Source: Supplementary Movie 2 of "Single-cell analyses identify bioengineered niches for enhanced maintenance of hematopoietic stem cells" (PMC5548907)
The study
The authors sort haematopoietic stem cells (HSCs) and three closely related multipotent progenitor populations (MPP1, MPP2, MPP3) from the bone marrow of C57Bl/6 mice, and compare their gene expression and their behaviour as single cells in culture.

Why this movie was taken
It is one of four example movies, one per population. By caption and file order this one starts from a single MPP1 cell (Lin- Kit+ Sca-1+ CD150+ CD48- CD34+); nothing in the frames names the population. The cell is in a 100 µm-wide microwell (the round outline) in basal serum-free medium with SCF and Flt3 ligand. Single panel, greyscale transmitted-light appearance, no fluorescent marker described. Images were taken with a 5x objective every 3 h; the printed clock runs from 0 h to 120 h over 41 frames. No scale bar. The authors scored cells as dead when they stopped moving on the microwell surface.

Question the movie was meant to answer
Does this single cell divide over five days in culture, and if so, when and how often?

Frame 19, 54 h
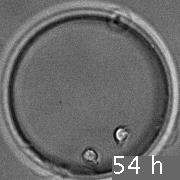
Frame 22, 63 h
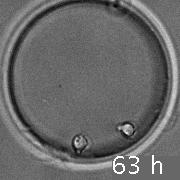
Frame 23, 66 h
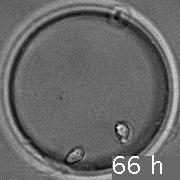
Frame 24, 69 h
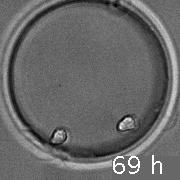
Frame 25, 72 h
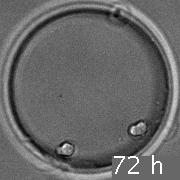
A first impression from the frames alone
The daughter's 'trailing knob' repeatedly sits on one fixed floor point, so the cell may be tethered there and pivoting rather than rebuilding its uropod. Seen: taking the dark floor speck as reference, I estimated where the faint particle (clear at 24-48 h and again at 72 h) should lie in each frame. By eye, the daughter's small tail at 54 h, its corner at 57 h, its knob at 60 h and its knob at 63 h all fall within about 1-2 µm of that point. The 66 h knob is within about 2-3 µm, and at 69 h a lobe covers the point. The body lies on a different side of the point over time: toward the wall at 63 h, away from the wall at 66 h. This gives another explanation for the earlier notes' 'swung or rebuilt uropod': a fixed adhesive foot with the body swinging around it. It would also explain why this daughter moved little while its sister ran across the well. Established: blood progenitors can hold on to a substrate by a localised rear or a thin tether while the body keeps moving. Inference: the spot is a preferred anchor, either sticky debris or material left by the mother. Because the cell stayed nearby, some overlap is expected by chance. The particle itself may also be what looks like a knob.

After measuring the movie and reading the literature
A blood progenitor's tail keeps touching one speck
In one young blood cell, in six of six consecutive pictures taken three hours apart, the tail or a corner lies within about 3 micrometres of the same speck on the well floor while the body sits on different sides of it; that the cell sticks there is a guess, and a lasting tether is not shown.

The tests that would prove sticking, a label, fast imaging and seeded floors, cannot be run on this movie, and frames outside the claimed episode do not repeat the effect as a group (p = 0.16). The claim is therefore about one daughter cell and one particle.

Blood progenitors crawl with a narrow rear, the uropod, that can stick. The first reader proposed that between 54 and 69 h one daughter of this MPP1 cell kept its tail on a floor particle while the body swung round.

The coincidence is there. After registration the faint particle reappears at one place before and after the episode, unmoved to about 0.3 µm. In six of six frames the tail, knob or corner lies near it: mean 1.65 µm, against 6.9 µm for randomly turned outlines. Four are clear knobs or tails; 57 and 69 h are a corner and a lobe. The body lies north, west, north, east, north and north-east. The particle is too dim to be the knobs at 60-66 h.

Because the pattern was picked after looking, I scanned every floor pixel and every six-frame window without using the particle. The tightest pivot was these six frames, one pixel from the particle; with all cells randomly turned, any place and window did as well in 2 of 300 runs. The pivot fell within 1.8 px of the particle in nine of nine outline settings, though significance was lost at the highest threshold (p = 0.18). Earlier fixed-window settings gave up to p = 0.35, and a separate knob detector failed where dim knobs vanish.

A continuous tether is not shown. The tail points away at 51 h, the cell is clear at 72 h, and a corner is back at 75 h. With 3 h gaps in cells that may cross a well within an hour, repeated touching of a sticky spot explains the frames as well as one hold, and the return better. Chance inward-pointing tails remain possible. The other three movies offer no test.

The paper scores divisions; neither Fig. 2 nor Supplementary Fig. 2 shows this, and its nearest remark is that HSCs on tethered ligands keep moving. Progenitors anchoring to stromal cells by a magnupodium and leukocyte rears stuck to matrix are known. What is left is one case on a stroma-free floor. Imaging every 1-2 min on clean and particle-seeded floors, scored blind, would decide it.

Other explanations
1. One unbroken tether 54-69 h with the body pivoting (the reader's reading): ~20%. For: six consecutive frames, best pivot 1 px from the particle. Against: 3 h gaps cannot show continuity (HSPCs on fibronectin can cover almost 100 µm in under an hour); leaving and returning at 72-75 h favours repeated contact.
2. Confined wandering with a uropod that happens to point inward: ~18%. For: held-out p 0.16; other floor points are occupied more; p is 0.18 at threshold 40. Against: selection-corrected 0 of 4000 and 2 of 300, vector-shuffle p 0.004, blind pivot coincident with the particle in 9 of 9 settings.
3. Optical artefact (particle brightening the edge, or drift): ~7%. For: possible contribution at 54 and 57 h. Against: background containing the particle was subtracted, knobs brighter, registration steady.
4. Particle carried by the cell: rejected, it does not move or change.

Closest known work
Nearest opened: PMC12238381 (passages). Human HSPCs in fibronectin-coated microwells form a narrow magnupodium attached to a stromal cell. Same: localised anchoring of a progenitor by a protrusion in a microwell. Differs: anchor is a living cell, fixed at 24 h, human. What is left as new: repeated tail contact with one particle on a stroma-free floor, in one cell.
PMC8479938 (Bessy 2021, original report): could not be opened.
PMC10431918 (passages): neutrophil uropods stay stuck to matrix while the front advances. Same: anchored rear. Differs: cell type, matrix.
PMC5531424 (passages): CD34+ cells switch between uropod-bearing and round forms. Same: mobile uropods; no fixed anchor in passages read.
PMC13617278 (passages): HSPCs on fibronectin attach, detach, migrate or stay. Same: transient adhesion; no pivot point in passages read.
PMC2794375 (search abstract only): flotillins in the uropod of primitive haematopoietic cells.

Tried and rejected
Particle drift or dragging: none beyond 0.5 px. Particle posing as the knob: too dim at 60-69 h. Wall-directed tails: angle to outward radius runs from 20 to 141 deg. General trapping at the particle: not the most visited floor point (11 of 41 frames; maximum 16 elsewhere). Mother's tail as a fixed foot: tip scatter at or above body scatter in all but one 6-frame window (6 h start, 11.5 vs 12.9 px). Selection of best window as the whole cause: 0 of 4000 at the particle, 2 of 300 anywhere. Absolute-contrast outlines: dominated by asymmetric halo. MPP2 daughters meeting at pointed ends: looked like cell-cell contact, floor fixity not measured.

